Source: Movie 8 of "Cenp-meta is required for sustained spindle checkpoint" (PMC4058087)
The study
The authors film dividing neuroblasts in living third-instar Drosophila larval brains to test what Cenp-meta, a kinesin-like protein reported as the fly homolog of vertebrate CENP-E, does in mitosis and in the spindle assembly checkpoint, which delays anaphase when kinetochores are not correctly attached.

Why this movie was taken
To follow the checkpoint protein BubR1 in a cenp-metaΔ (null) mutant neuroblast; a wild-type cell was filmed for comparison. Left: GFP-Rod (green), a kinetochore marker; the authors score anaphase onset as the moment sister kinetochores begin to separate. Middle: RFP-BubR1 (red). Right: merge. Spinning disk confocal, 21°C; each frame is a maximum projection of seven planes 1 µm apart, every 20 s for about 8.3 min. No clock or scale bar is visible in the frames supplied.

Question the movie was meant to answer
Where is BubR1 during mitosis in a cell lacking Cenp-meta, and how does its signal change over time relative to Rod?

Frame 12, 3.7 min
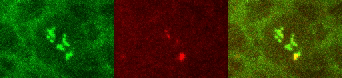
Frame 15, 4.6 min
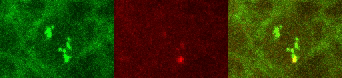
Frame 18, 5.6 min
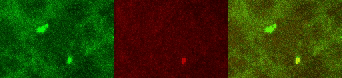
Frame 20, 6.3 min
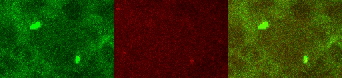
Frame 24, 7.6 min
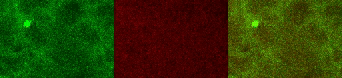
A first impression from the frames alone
BubR1 leaves the isolated focus gradually while Rod stays bright, and the loss begins before the focus moves off. Seen: BubR1 at the focus falls from about 5.0 min and is at the limit of detection by 7.0 min, while Rod there is bright to 6.6 min. The focus barely shifts until about 5.6 min, then moves steadily outward, so BubR1 loss starts before the fast motion. Inference: two causes are possible. Falling Cdk1 activity could dismantle the checkpoint mark whatever the attachment, or the chromosome could finally be captured, lose BubR1 and then be pulled poleward. The order of events makes late capture worth testing and the separate Rod behaviour shows that the two proteins are released by different rules.

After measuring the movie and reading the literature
Checkpoint protein leaves stray chromosome during late anaphase
In one fly neural stem cell lacking Cenp-meta, a chromosome left off the central plate loses its 'stop' protein BubR1 within about two minutes in anaphase while Rod stays and before the chromosome travels outward, but the cause (a cell-wide exit signal or late capture by the spindle) cannot be settled from these movies.

The decisive tests cannot be run: no cell here carries BubR1 together with a microtubule or Cyclin B marker. Timing is seen; cause is inferred.

Kinetochores recruit BubR1 when not properly attached. In this cenp-metaΔ neuroblast one focus off the plate stays rich in BubR1 after sister kinetochores begin to separate at about frame 8. BubR1 there declines slowly, to about 0.65 by frame 16 after a rough bleaching correction, then falls to 0.11 by frame 21. The pace changes at frame 15.75 (14.9-16.5). Rod in the same place shows no trend over frames 16-21, then is itself lost at 23-24, so later frames say nothing. Red background falls only 17%. Both channels are near display ceiling, so the break may be exaggerated.

The focus moves off at frame 17.5 (17.0-17.75), after the BubR1 break. But the opposite sister set starts its fast run at 15.5, together with that break, and the focus then moves 12.9 px along the spindle axis against 16.2 px for that set. This suits a cell-wide event followed by spindle elongation. Against it, the focus also shifts 10-13 px toward the axis, and residual plate BubR1, close to background, does not accelerate.

The second mutant cell (Movie 9) is mixed. BubR1 on its focus falls from 1352 to 367 in frames 7-9 while the focus gains no ground on either sister set. From frame 9 to 12 it then moves 11.2 px toward the upper pole, so loss before outward motion occurs in 2 of 2 foci, as late capture also predicts. Rod there does not stay bright (1155, 179, 251, 57 at frames 6-9), so Rod retention at a stray focus is 1 of 2. In the one wild-type cell, plate BubR1 disappears while Rod on both sets stays bright, so Rod outlasting BubR1 is normal in anaphase.

The lower sister set closes on the focus and vanishes at frames 15-17; the focus gains neither Rod nor area and a faint remnant persists, so exit from the stack is likelier than merger.

The source reports BubR1 visible until late anaphase, with still frames and no traces, and plots Cyclin B in other cells. Cdk1 dependence of the checkpoint is known in human and mouse cells; in flies Mps1 is dispensable for BubR1 localisation, so the route may differ. I put a cell-wide cause at about 50% and late capture at about 35%. New here is a timed trace from one cell.

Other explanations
Late capture, then BubR1 loss, then poleward pull: about 35%. For: BubR1 falls before outward motion in 2 of 2 foci; off-axis convergence in Movie 8; peak step 5.3 px against 3.9 for the opposite set. Against: parallel elongation accounts for the along-axis part in Movie 8; in Movie 9 the focus gains no ground on either set during the loss itself. Poleward pull may follow capture with a delay, so this does not refute it. Both causes may act together.
Focus joined or replaced by the lower sister set: about 15% as a contributor (overlaps others). For: that set (about 10,000 Rod units, frames 12-13) closes on the focus and vanishes from its place at frames 15-17. Against: no gain of Rod or area at the focus (36-39 px before, 39 at frame 17) and a faint remnant at about (71,45) in frames 17-18; clipping weakens this.
Defocus: <5% for Movie 8 frames 16-21 (Rod steady), real for 22-24. In Movie 9 it may contribute, since Rod falls with BubR1.
RFP bleaching: <3% (17% background fall).
One continuous slow decay: <5%; half-life changes about tenfold, though clipping may exaggerate it.

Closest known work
Nearest: PMC4058087 (source; opened, passages): BubR1 and Mad2 persist on unaligned kinetochores to late anaphase in the same cell; Cyclin B falls continuously. Left as new: the two-phase BubR1 time course and its order relative to spindle elongation and focus motion, in one cell.
PMC6446832 (opened, passages): human cells; CCNB1 fall and PP2A-B55 end MPS1 localisation to unattached kinetochores. Same proposed cause; other species and read-out. PMC5433843 (opened, passages) says Mps1 is dispensable for BubR1 kinetochore localisation in flies, so the link is indirect and goes partly against transferring that mechanism.
PMC3969274 (opened, passages): mouse oocytes and zygotes; the checkpoint depends on Cdk1. Same principle; no BubR1/Rod traces in the passages read.
PMC6706241 (opened, passages): Cyclin B decline and Cdk1 activity continue through anaphase in Drosophila and human cells; no BubR1 data in the passages read.
PMC2964898 (not opened, abstract only): budding yeast, Sli15 dephosphorylation prevents re-engagement.
None found that plots BubR1 against Rod on a stray kinetochore through anaphase.

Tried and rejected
Bleaching (17% vs about 90%). Repeated frames (none). Defocus for frames 16-21 (Rod steady), accepted for 22-24. 'Loss begins at 5.0 min' as worded: decline starts early and accelerates at about frame 16. 'Barely shifts until 5.6 min': accepted for frames 8-17 only; the focus drifted about 5 px in frames 1-8. Merger with the lower set: not supported, test weakened by clipping. My first draft said the Movie 9 focus was about 12-14 px from the nearer set and showed loss without poleward motion; a check corrects this (nearer set 9.4-14.4 px; motion toward the upper pole follows). Frame-26 drift estimate (-37 px) not used. Mad2 movies only viewed; brightness flickers in s7.

